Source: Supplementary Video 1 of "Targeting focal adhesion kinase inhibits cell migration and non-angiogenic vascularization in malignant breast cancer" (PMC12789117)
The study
The authors treat two human breast cancer cell lines, JIMT-1 (HER2-positive, trastuzumab-resistant) and MDA-MB-231 (triple-negative), with the oral FAK inhibitor defactinib, and test what it does to cell shape, migration, the arrangement of cells on Matrigel, and tumours in mice.

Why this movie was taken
It is the vehicle control (DMSO, no defactinib) for JIMT-1 cells in a tube formation assay, which tests whether cells seeded on Matrigel arrange themselves into vessel-like structures. It is to be compared with a movie of defactinib-treated JIMT-1 cells. Single panel, phase contrast, greyscale; no fluorescent marker. Cells were seeded in Matrigel-coated 24-well plates in complete EBM-2 medium and kept at 37 °C with 5% CO2. The methods say images were taken "at 2 min and 30-s intervals" for up to 24 h after seeding; the exact interval and total time of this file are not stated. 144 frames; no clock or scale bar in the frames.

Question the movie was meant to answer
How do untreated JIMT-1 cells move and arrange themselves on Matrigel over time, and do they form vessel-like structures?

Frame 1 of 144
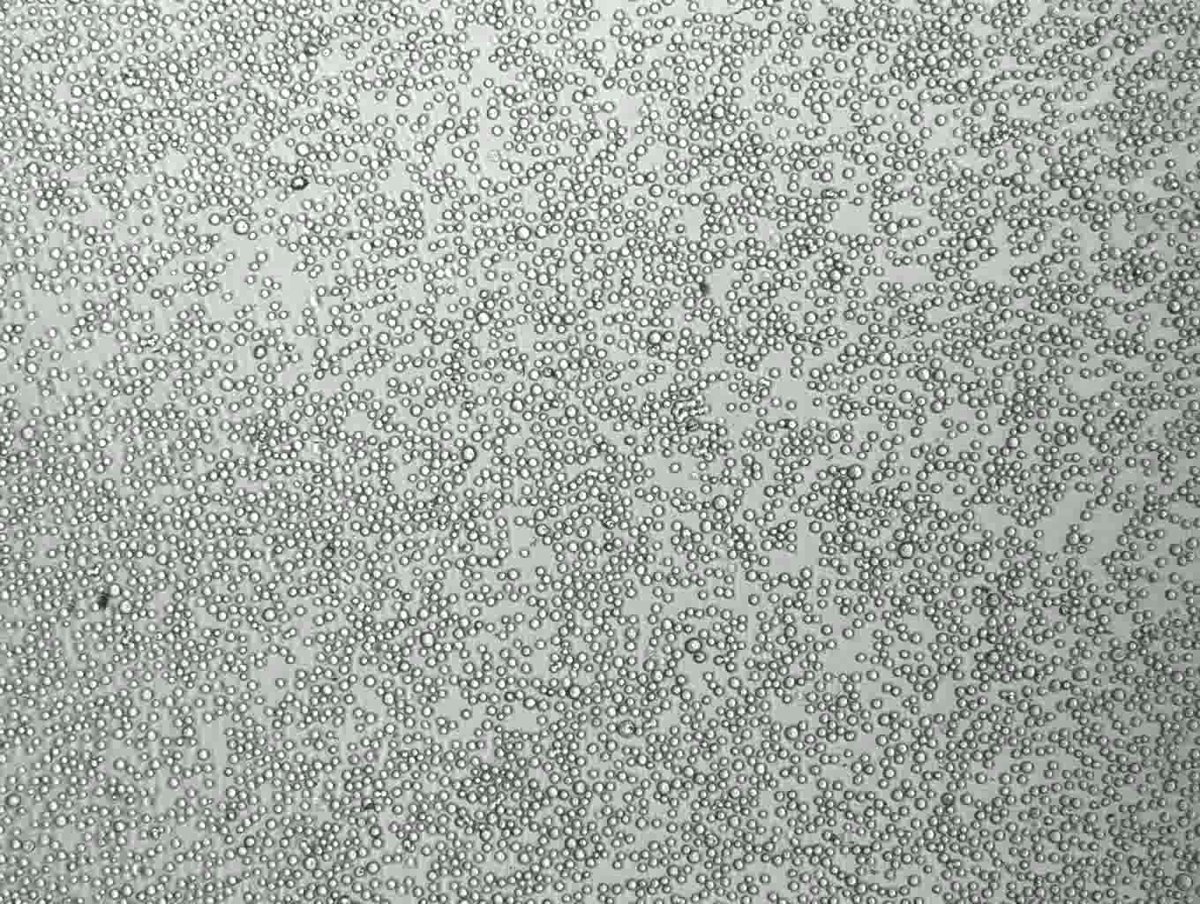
The system is a dense population of JIMT-1 cells, HER2-positive, trastuzumab-resistant breast carcinoma cells, settled on Matrigel, a soft basement-membrane gel rich in laminin and collagen IV. Cells normally grip such a matrix through integrins, whose clustering recruits and activates FAK. Together with Src, FAK drives adhesion turnover and, through Rho-family GTPases, protrusion and actomyosin contraction. Cells that pull on a compliant gel can draw its fibres and their neighbours together, while cadherins hold touching cells to each other. In endothelial cells this balance produces cords around empty spaces; some aggressive tumour cells do something similar, called vasculogenic mimicry. With only DMSO present, FAK signalling should be intact, so the movie shows what these cells do before defactinib is tested.

At this point the cells look freshly seeded. Nearly all are separate, round and refractile, without visible lamellipodia or elongation, as expected of detached cells that have not yet spread and whose cortical tension keeps them spherical. They are scattered almost evenly, and the small bare gaps and loose clumps probably reflect chance settling rather than migration. No cords or networks exist yet. Whether the cells will spread, pull into cords or simply aggregate cannot be told from this frame.

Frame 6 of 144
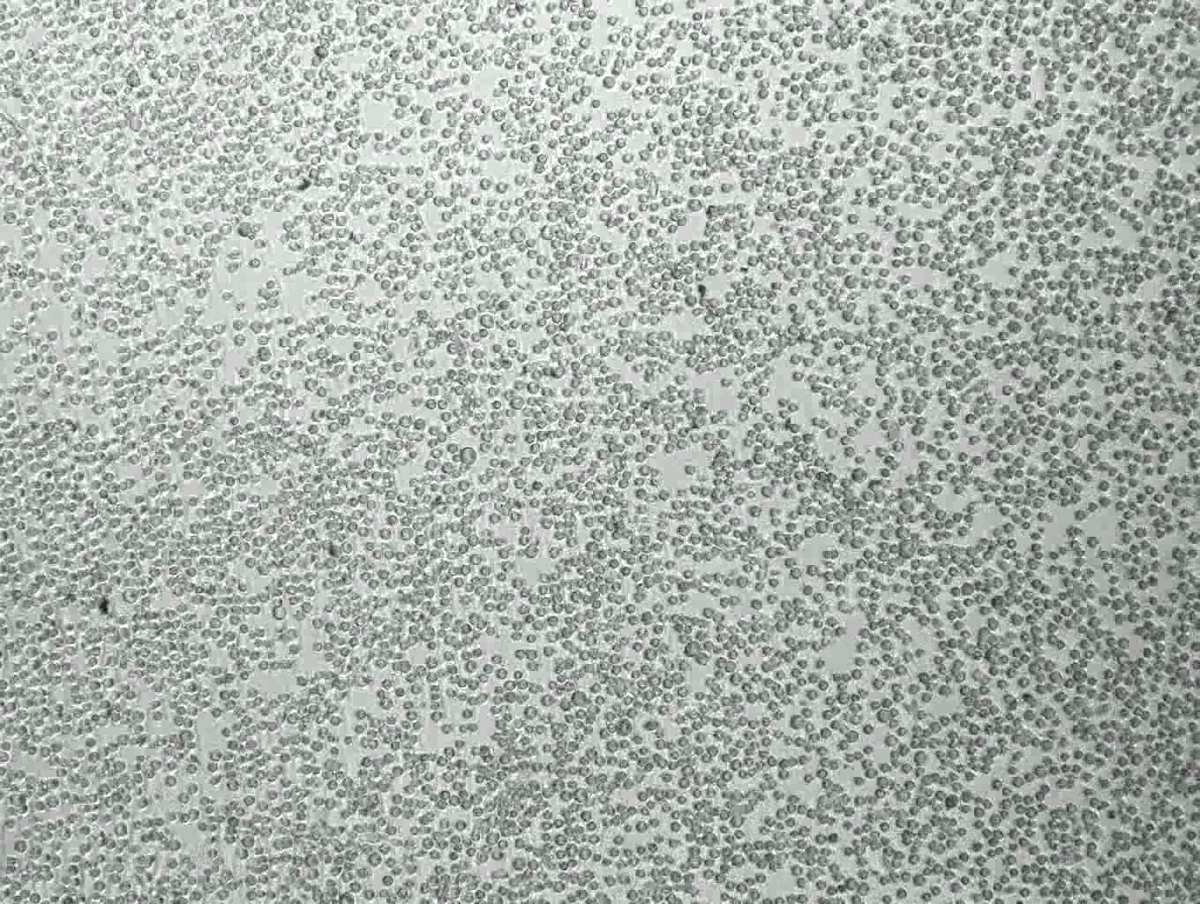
The JIMT-1 cells are probably making their first contacts with the gel and one another, but they have not begun to build a network. Nearly all remain compact and roundish, without clear protrusions or elongation. Their bright, refractile look is lost across the whole field in the very first step and then stays lost. Such synchrony points largely to a change of focus, perhaps as the cells settled or the gel warmed, so it cannot be read as spreading.

The slower change is modest. Neighbours shift by about a cell diameter, and some bare patches open or join while others persist, as small loose groups draw closer. Fixed specks hold their places, so this is not simply stage drift. Early integrin grip and weak traction on the gel, with cadherin contacts retaining neighbours that meet, could produce it; residual settling or fluid flow could too. FAK's part cannot be judged from this movie alone.

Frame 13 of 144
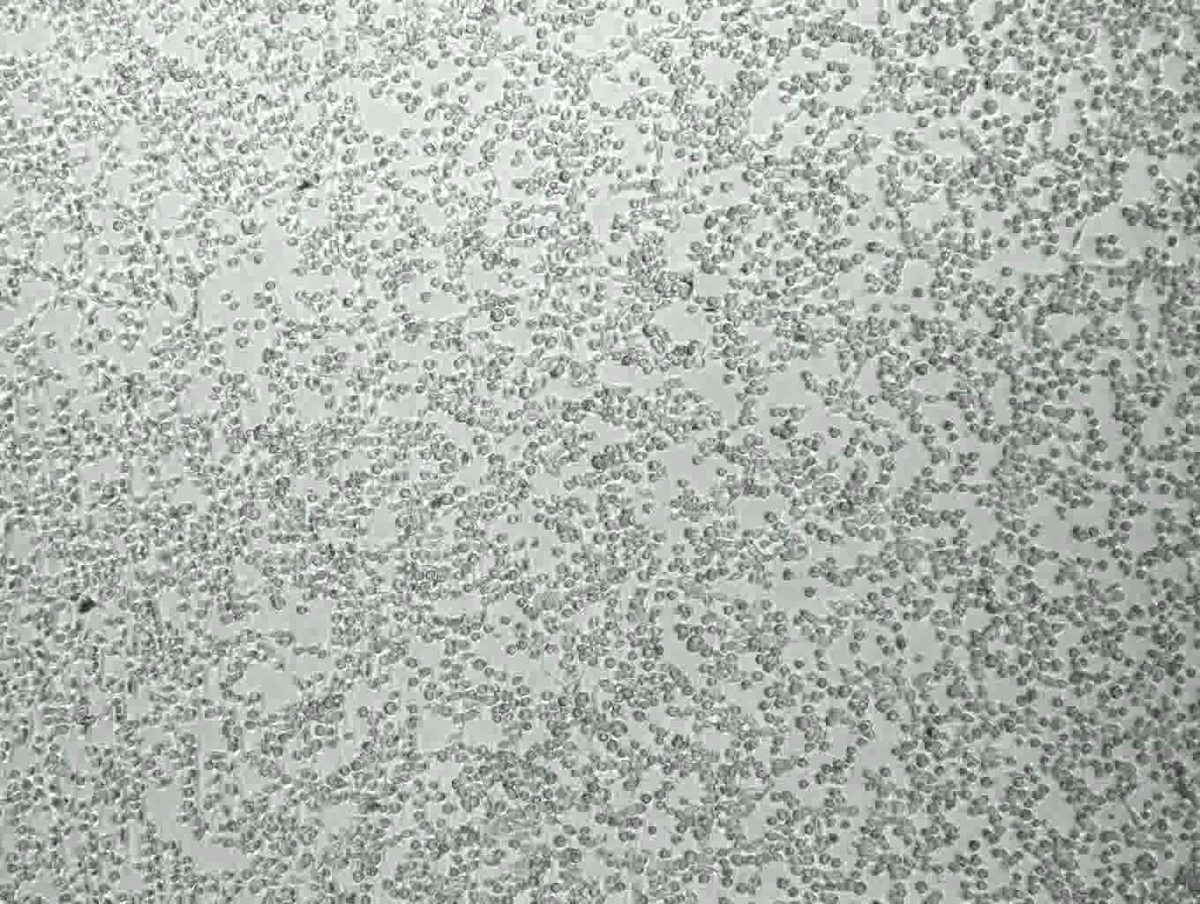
The JIMT-1 cells are now gathering: what was a nearly even scatter is breaking into short, branching chains and clumps with wider bare spaces between them. The gaps enlarge and merge step by step across the field, most clearly in the later part of the interval, which fits active rearrangement better than settling. Most cells remain compact, so they are probably being drawn together without much spreading; a few elongated outlines are too indistinct to call protrusions.

The likely engine is integrin-anchored actomyosin pulling on the soft gel, with cell–cell adhesion holding neighbours once they touch. One dark speck creeps steadily by about a cell diameter while another stays put, so the earlier statement that specks hold their places no longer applies to all of them. This uneven movement suggests local gel deformation, or cells towing debris, rather than stage drift. The chains are still short and loose, and not yet a closed, vessel-like network.

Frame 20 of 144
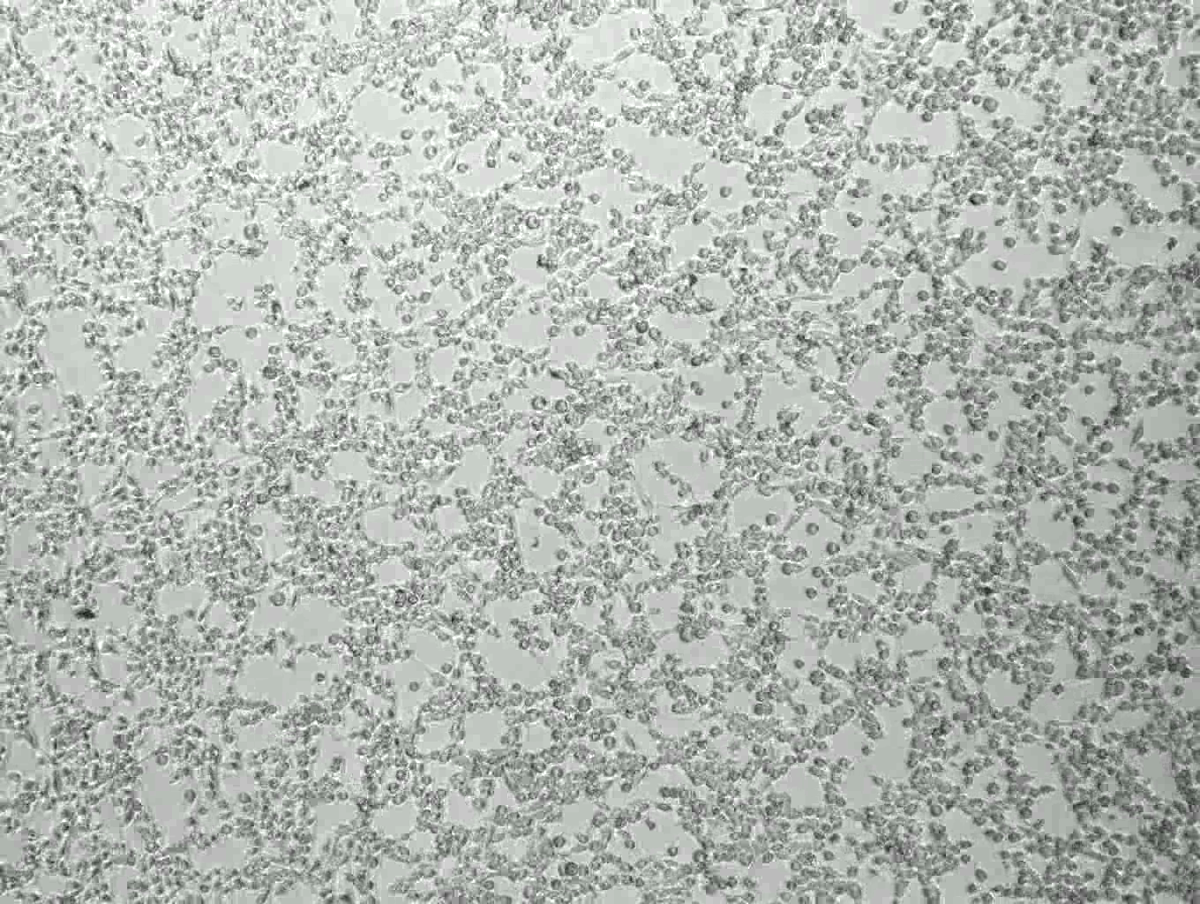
The JIMT-1 cells are joining their short chains into a loose, irregular mesh. Strands mostly several cells wide now surround many bare spaces, and these have become larger and more sharply bounded as cells crowd along their edges. The spaces open progressively while neighbouring strands thicken, so the cells are being redistributed, with no need to invoke cell loss. Two dark specks stay nearly in place, which argues against bulk drift.

More cells now look elongated, especially along gap borders and in narrow bridges, strengthening the earlier tentative hint of spreading. They are probably gripping the gel through integrins and lining up with tension along the strands, while cadherin contacts gather their neighbours. Single round cells remain stranded inside several gaps, perhaps because they lack contacts to pull them in or adhere weakly.

The pattern resembles early network formation, but many strands are broad and ragged, and nothing here shows a lumen. Simple aggregation with holes remains possible.

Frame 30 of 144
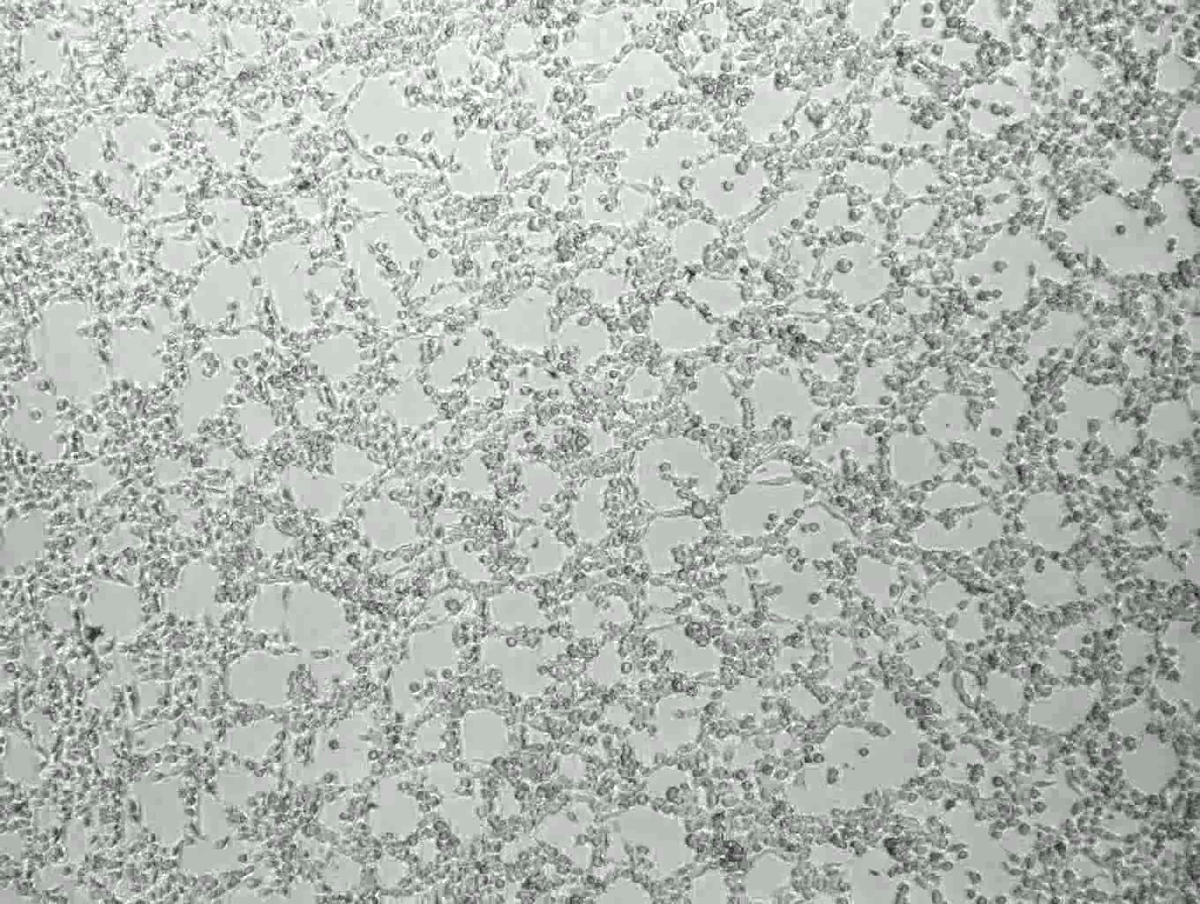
The JIMT-1 cells are tightening their loose mesh into a more connected network. More of the bare spaces are now rounded and enclosed by continuous borders, and many strands are narrower and better defined. The smoother outlines suggest that linked cells are pulling along the borders, probably through actomyosin tension carried across cell–cell contacts, with elongated cells aligned along several cords. The change is gradual, and the crowded flank that lagged behind opens into meshes mainly late in the interval.

Several round cells isolated inside gaps barely move while the strands around them rearrange. This supports the idea that being linked to neighbours matters more here than solitary crawling, and it argues against flow or a wholesale slide of the gel. Weak attachment or poor viability could also explain why they stay behind.

Many junctions are still thick, ragged clumps. The pattern is vessel-like only in plan view, since phase contrast shows no lumen.

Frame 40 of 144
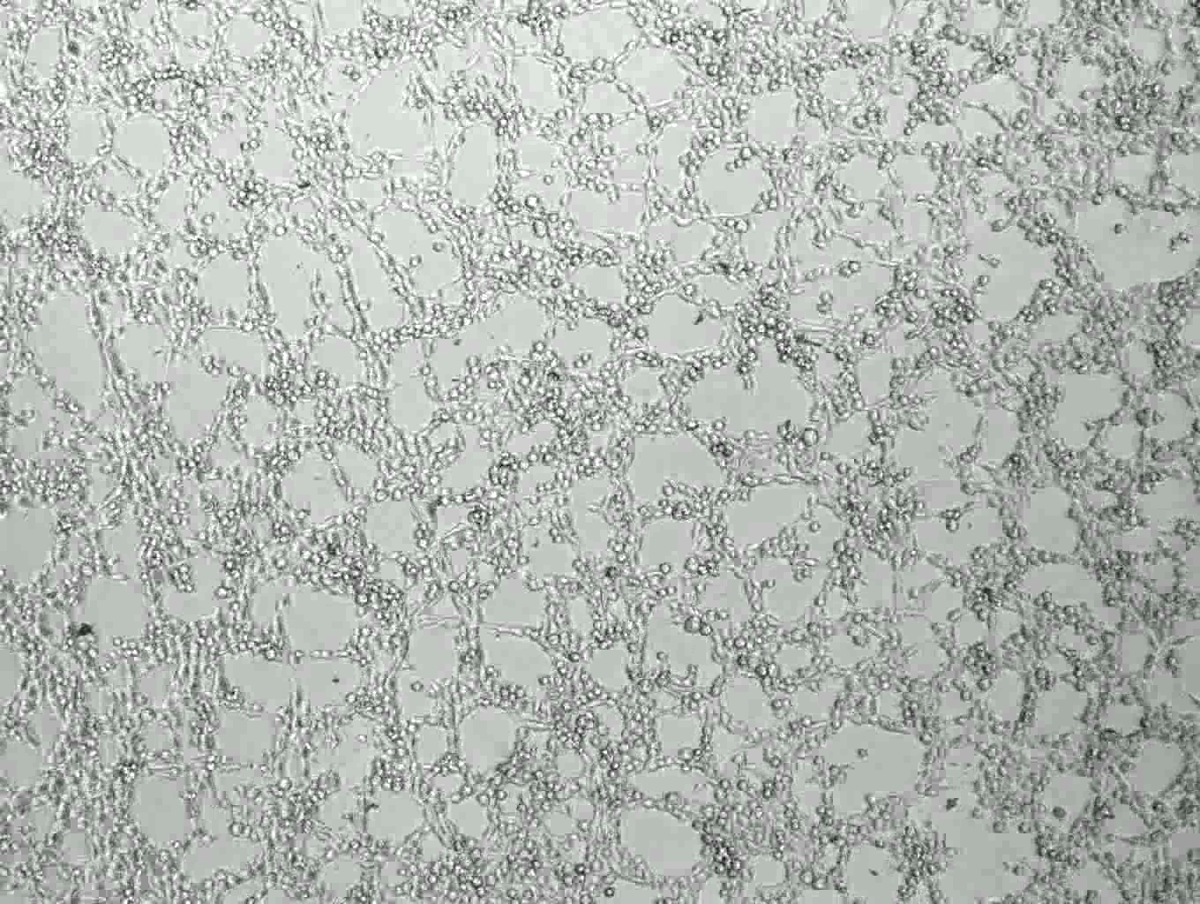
The JIMT-1 cells are still clearing space within the pattern they have laid down. Total bare area grows by about a fifth while the number of spaces does not fall, so existing spaces mostly widen and round up. Thin partitions do break or retract here and there, letting neighbours merge, as cells gather into the remaining cords and junctions. This is what linked cells would do if they keep pulling on one another and the weakest bridges fail: in A431 carcinoma cells on Matrigel, spaces likewise grow and merge, and do so more slowly when myosin II is inhibited (PMC6834294). The rearrangement is gradual.

Slender, elongated cells now span gaps and line many cords, while round, refractile cells cluster at junctions. This probably reflects two states: cells spread along the gel under tension, and cells held in heaps mainly by cell–cell contact. A focus shift in the last step sharpens both, so their sudden clarity is not sudden spreading or rounding.

A few stragglers stay put inside gaps, but others now appear to have joined the borders, so the earlier view of isolated cells as nearly immobile does not fit all of them. Cords and clumps still coexist, leaving both network formation and aggregation open.

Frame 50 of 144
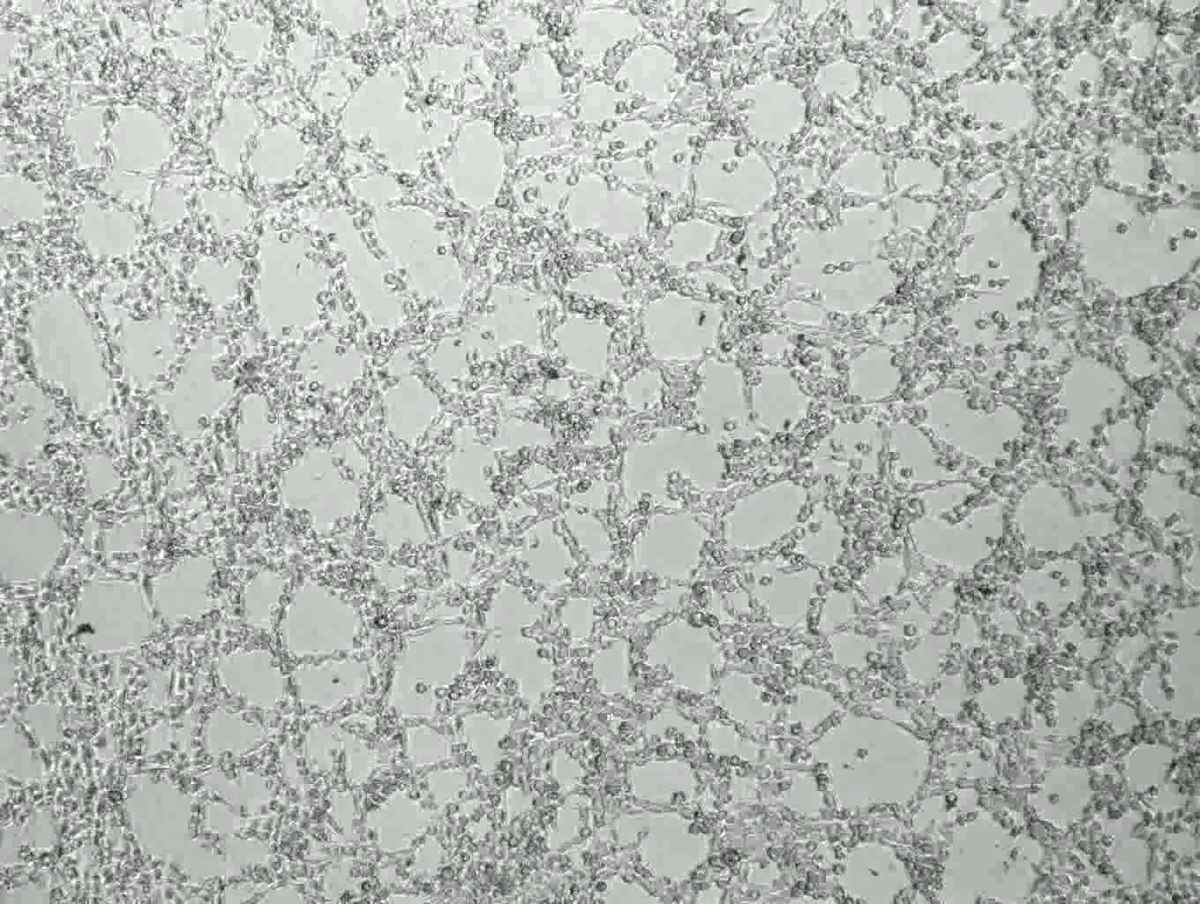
The JIMT-1 network is now holding its overall layout while its cells keep remodelling locally. Many large spaces keep their place and shape, and their borders become smoother and rounder, as expected where linked cells pull along a continuous edge and the gel resists. The denser flank is still catching up: gaps there open and round out gradually as cells crowd into the surrounding strands.

Remodelling runs in both directions. Some partitions thin or disappear, but elsewhere cells line up in narrow strands that reach into or across spaces that were open. Slender cells or processes running straight between clumps probably adhere to the gel and bear tension, perhaps guiding others along. Adhesion turnover of the kind FAK supports would allow this, but is not measured here.

Refractility comes and goes with focus, so the greyer cells have not flattened. Broad multicellular clumps remain at many junctions, leaving a mixed cord-and-aggregate pattern.

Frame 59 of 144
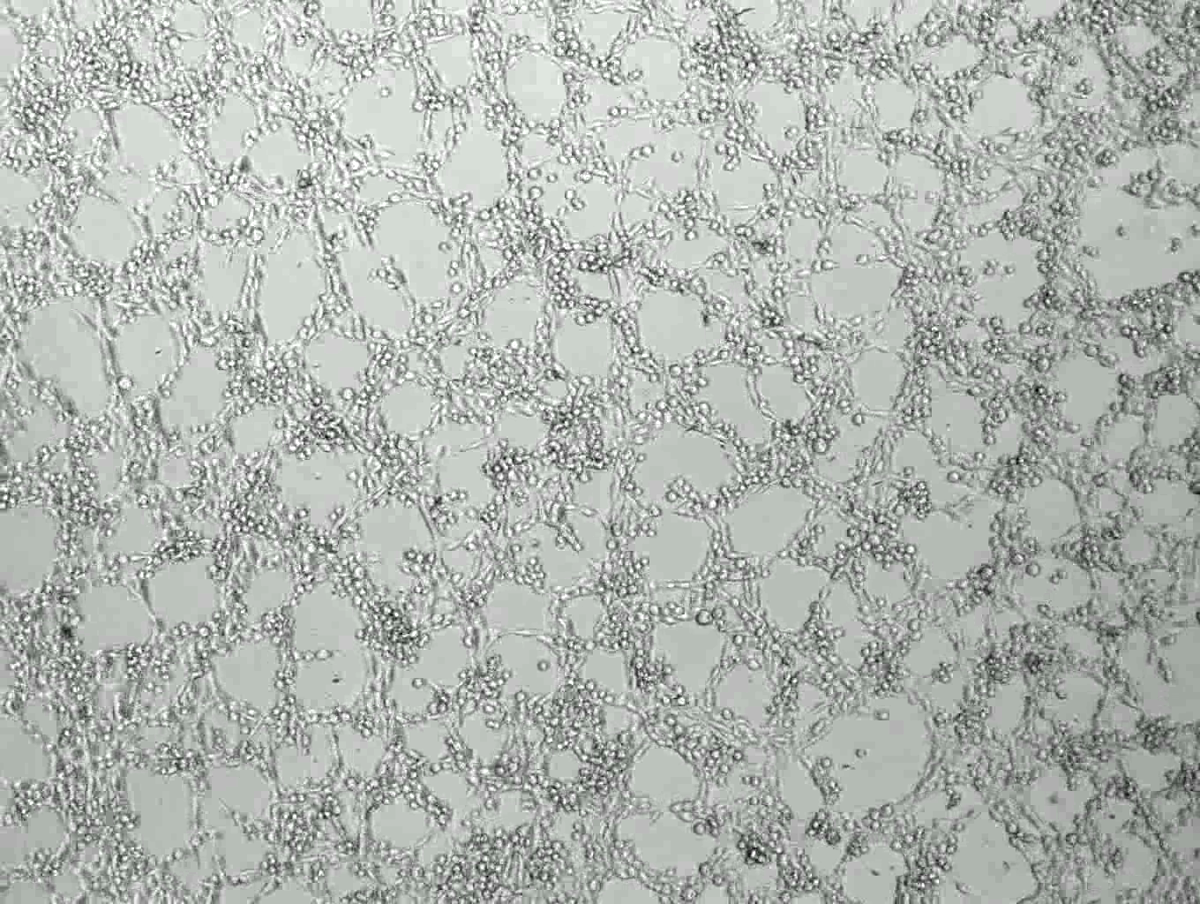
The JIMT-1 cells are maintaining their network while exchanging positions within it. Most large spaces persist near fixed specks, so the network's layout is now fairly stable, but cells keep shifting along strands and crossing some gaps. In the once-lagging flank, a space that holds a loose cell pair rounds up and becomes smaller as cells close in around its edge. The neighbouring gap is narrowed too: stragglers in its lower part are taken into the advancing strand, where cadherin contacts could retain them, while a small cluster higher in the gap stays isolated.

Elongated cells lie side by side in several cords, consistent with integrin grip and tension along the strand, yet round cells still heap at junctions. A dark particle moves about a cell diameter into a strand while other specks stay put, supporting local towing over bulk drift. The cells look sharper only because focus alternates. Continuous remodelling without a sweeping reorganisation suggests traction and resistance are roughly balanced; the pattern remains part cords, part aggregates.

